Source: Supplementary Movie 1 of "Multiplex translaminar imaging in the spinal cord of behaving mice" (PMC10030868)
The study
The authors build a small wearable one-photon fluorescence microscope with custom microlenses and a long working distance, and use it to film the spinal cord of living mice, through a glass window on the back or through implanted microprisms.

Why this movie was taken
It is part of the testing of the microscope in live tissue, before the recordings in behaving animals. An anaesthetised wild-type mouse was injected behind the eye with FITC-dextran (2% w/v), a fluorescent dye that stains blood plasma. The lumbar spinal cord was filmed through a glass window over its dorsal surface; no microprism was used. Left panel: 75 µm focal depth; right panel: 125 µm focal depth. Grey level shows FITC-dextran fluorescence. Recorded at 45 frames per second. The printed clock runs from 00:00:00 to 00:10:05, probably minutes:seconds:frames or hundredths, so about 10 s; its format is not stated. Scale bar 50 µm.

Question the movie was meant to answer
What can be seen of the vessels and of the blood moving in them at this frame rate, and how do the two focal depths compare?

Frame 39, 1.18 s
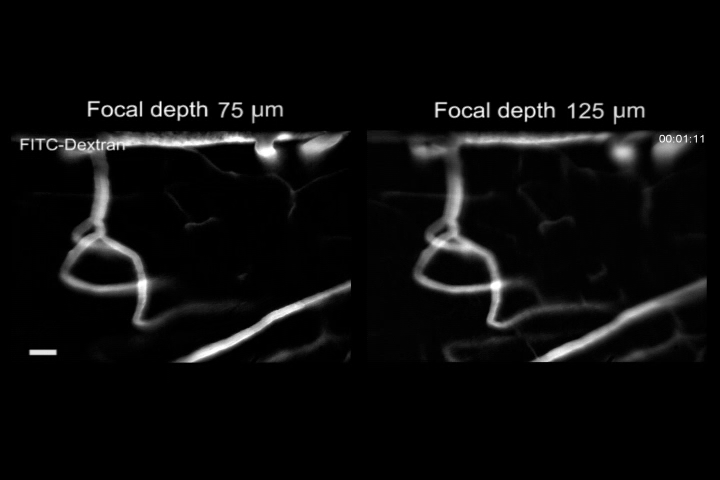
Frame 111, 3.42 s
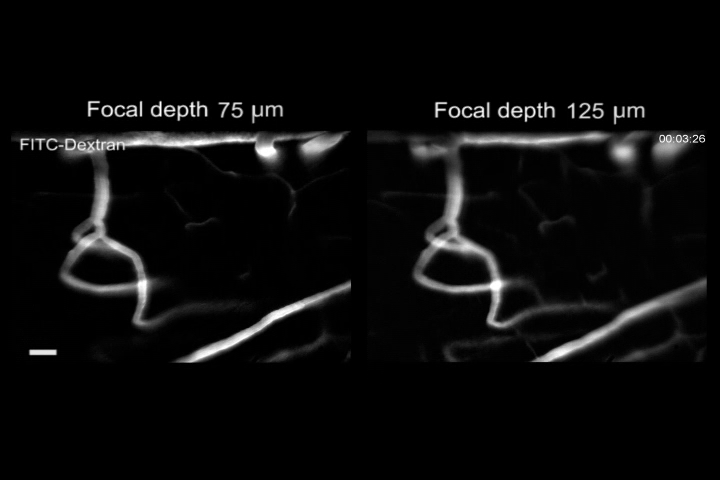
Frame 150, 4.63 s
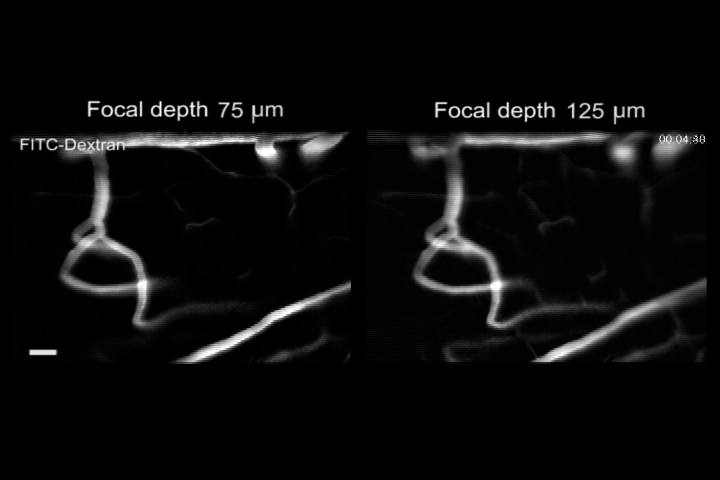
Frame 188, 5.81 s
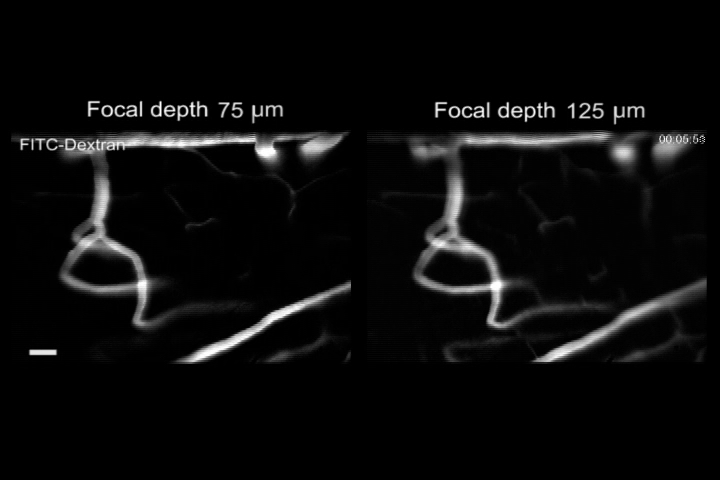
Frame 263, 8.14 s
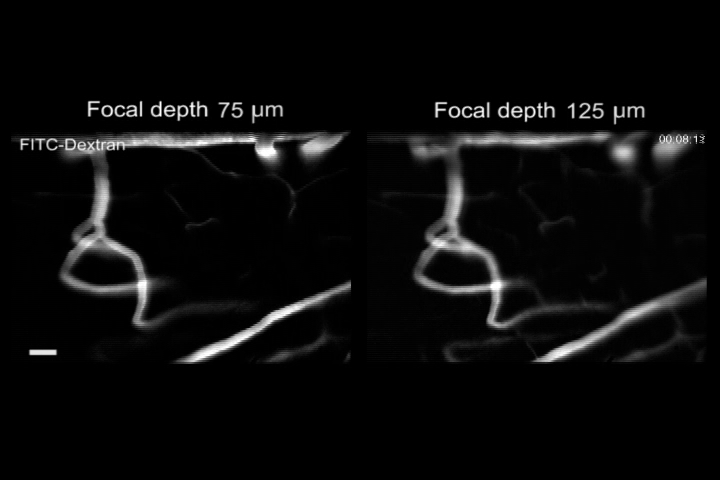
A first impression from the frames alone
A venous drainage divide seems to sit at the bulb and jump toward the trunk with each slow cycle. Seen, with directions from the notes: between reversals, blood leaves the bulb both toward the trunk and into the far stretch, so the bulb acts as a divide between two outlets. In each reversal the trunk-side limb runs back across the bulb's mouth and the far stretch dims (eight dim states, about 1.17 s apart, sharp in the kymograph). The right loop branch was reported to keep its direction and speed while the limb above it reverses. By mass balance, if the trunk also keeps flowing, part of its blood must leave by the far route at those moments. Inference: a small change in pressure balance between two outlets would do this, whereas a strong back-pressure wave should also slow the trunk and its tributaries. Blood from one territory would then switch exits once per cycle, which is more than a brief backflow. Caveats: vein identity and breathing are inferred, and the window or laminectomy could load the vein unevenly.

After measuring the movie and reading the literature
Spinal vein's drainage divide jumps each slow cycle
In one anaesthetised mouse, a stretch of a spinal cord surface vein runs backward for about 0.15 s roughly once per second, so the point where its blood divides between two exits appears to hop from a bulb-like junction towards the next side branch and back, while a tributary keeps draining inward.

What could not be tested comes first: breathing was not recorded, trunk speed was not measurable, and window contact was not varied. The cause is therefore inferred, and everything below is one vein in one mouse.

The edge vessel receives a trunk on the left and a bulb-shaped vessel on the right. Loop branches below converge into the trunk, so this is a venous tree. Most of the time blood in the limb between bulb and trunk runs from bulb to trunk at about 0.5 mm/s, while beyond the bulb it moves the other way. The bulb is a drainage divide.

About every 1.17 s the limb reverses for 4-5 frames (about 0.15 s): 8 of 8 complete cycles, never with shifted onsets. The separately timed 125 µm panel repeats it in 9 of 9, the last weakly. Static vessels move at most 0.13 px with the cycle.

The far stretch does not flow inward: dark and refill fronts travel outward in 8/8 and 9/9 events. At 75 µm the right loop branch keeps its pooled speed and its direction in 8/8. Beyond the trunk junction, texture points away from the junction in 7/8 events and slows almost to rest. So the divide most likely moves to or near the trunk junction.

Several measurements speak against a purely local change. The lower-right vessel slows modestly in events, by about 20% at 125 µm, and the 125 µm loop could have slowed. Brightening reaches the farther left stretch late in only 5/8 and 7/9 events. A mild tree-wide pressure change on top of an uneven one is possible.

One part of the interpretation fails. The trunk-side bright front penetrates only about 100 µm of the roughly 280 µm to the bulb; a clear out-and-back path was tracked in 5 of 8 events, a small one in 2, and only the return in 1. In the visible lamina trunk blood is not delivered to the other exit; the segment shuttles.

Breathing is the likely driver (51-57 per minute, with a separate 9 Hz peak consistent with heartbeat). Opposite respiratory epidural pressures along the human spine, cited in PMC5884798, would suit unequal outlets, but that link is untested.

The paper does not mention it; Supplementary Fig. 4 shows 1-s averages that hide it. The nearest opened paper, PMC11014502, reports mean speeds in these veins. I found no printed case in spinal surface veins, but a key cortical paper was unavailable.

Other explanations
(a) Tissue or focus motion. Against: static shift at most 0.13 px, brightness change about 1%; texture itself reverses. About 2%.

(b) Back-pressure on the whole venous tree. Against: right loop at 75 µm unchanged when pooled, far stretch outward 8/8 and 9/9. For: lower-right vessel slows, about 20% at 125 µm; left stretch slows; 125 µm loop poorly constrained. A mild tree-wide component is plausible (about 35%); as the whole explanation about 10%.

(c) The far dark front is a sideways shift of a bright lamina rather than advection. For: 15 px/frame against 3 in the limb. Would weaken the far-exit evidence but not the limb reversal or outward refill. About 25% as a contributor.

(d) Window or laminectomy loading one outlet. Dura intact, coverslip sealing the laminectomy. Untested; about 40% as a contributor.

(e) Aliasing or interlacing. Against: one continuous streak pattern slows, turns and returns, in both combing regimes and both panels. About 3%.

(f) Arterial vessels. Against: both loop branches converge into the trunk. About 5%.

(g) Left stretch stalls rather than flowing out, so the divide is not precisely at the trunk junction but the limb blood is all sent right. For: speed near -1 px/frame late in the event, one event at -0.01. About 15%.

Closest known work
Nearest opened: PMC11014502 (passages): three-photon blood speed in mouse cord from dorsal venules and dorsal spinal vein to arterioles, breathing held near 1 Hz. Same organ and vein class; passages found report mean speeds, no reversal or divide. Left as new: a per-cycle reversal between two venous junctions with tributary inflow maintained.

PMC10200062 (passages): cord venule flow after injury; states venule flow is the least affected by breathing and heartbeat, citing cortical work.

PMC5884798 (passages): human respiratory watershed of spinal CSF; cites opposite respiratory epidural pressure changes above the heart and in the lumbar region. Same probable driver; but CSF, human, large scale; lumbar epidural venous flow not measured.

PMC8298457 (passages): pulsatile and retrograde flow in anastomotic vortex veins of the eye; venous two-outlet analogue in diseased human choroid.

PMC12822393 (passages): anaesthesia doubles flow pulsatility in mouse cortex; no reversal in passages read.

Not opened: Santisakultarm 2012, PMC3330793 (unavailable), the most relevant cortical paper; PMC9405895 and PMC11087902 (search openings only), breathing and neck venous flow, jugular reversal.

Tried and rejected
Trunk velocity: no stable lag in either panel. Left loop branch: weak correlation, not used. Lag-1 correlation in the far stretch during events is locked by a standing brightness gradient, so front times were used. The 125 µm far-stretch correlation gave NaN lag readouts (line too short); its fronts were used. First tracking of the bright front near the trunk was noisy and was redone per event. Arrival-time test in the left stretch gave a mixed result (5/8, 7/9). Per-event left-stretch lag in the rebound was inconsistent (6/8), so the rebound is only a pooled impression. Volumetric mass balance not attempted: vessel cropped, depth unknown, bulb partly saturated (13%). One registration script failed and was rewritten.

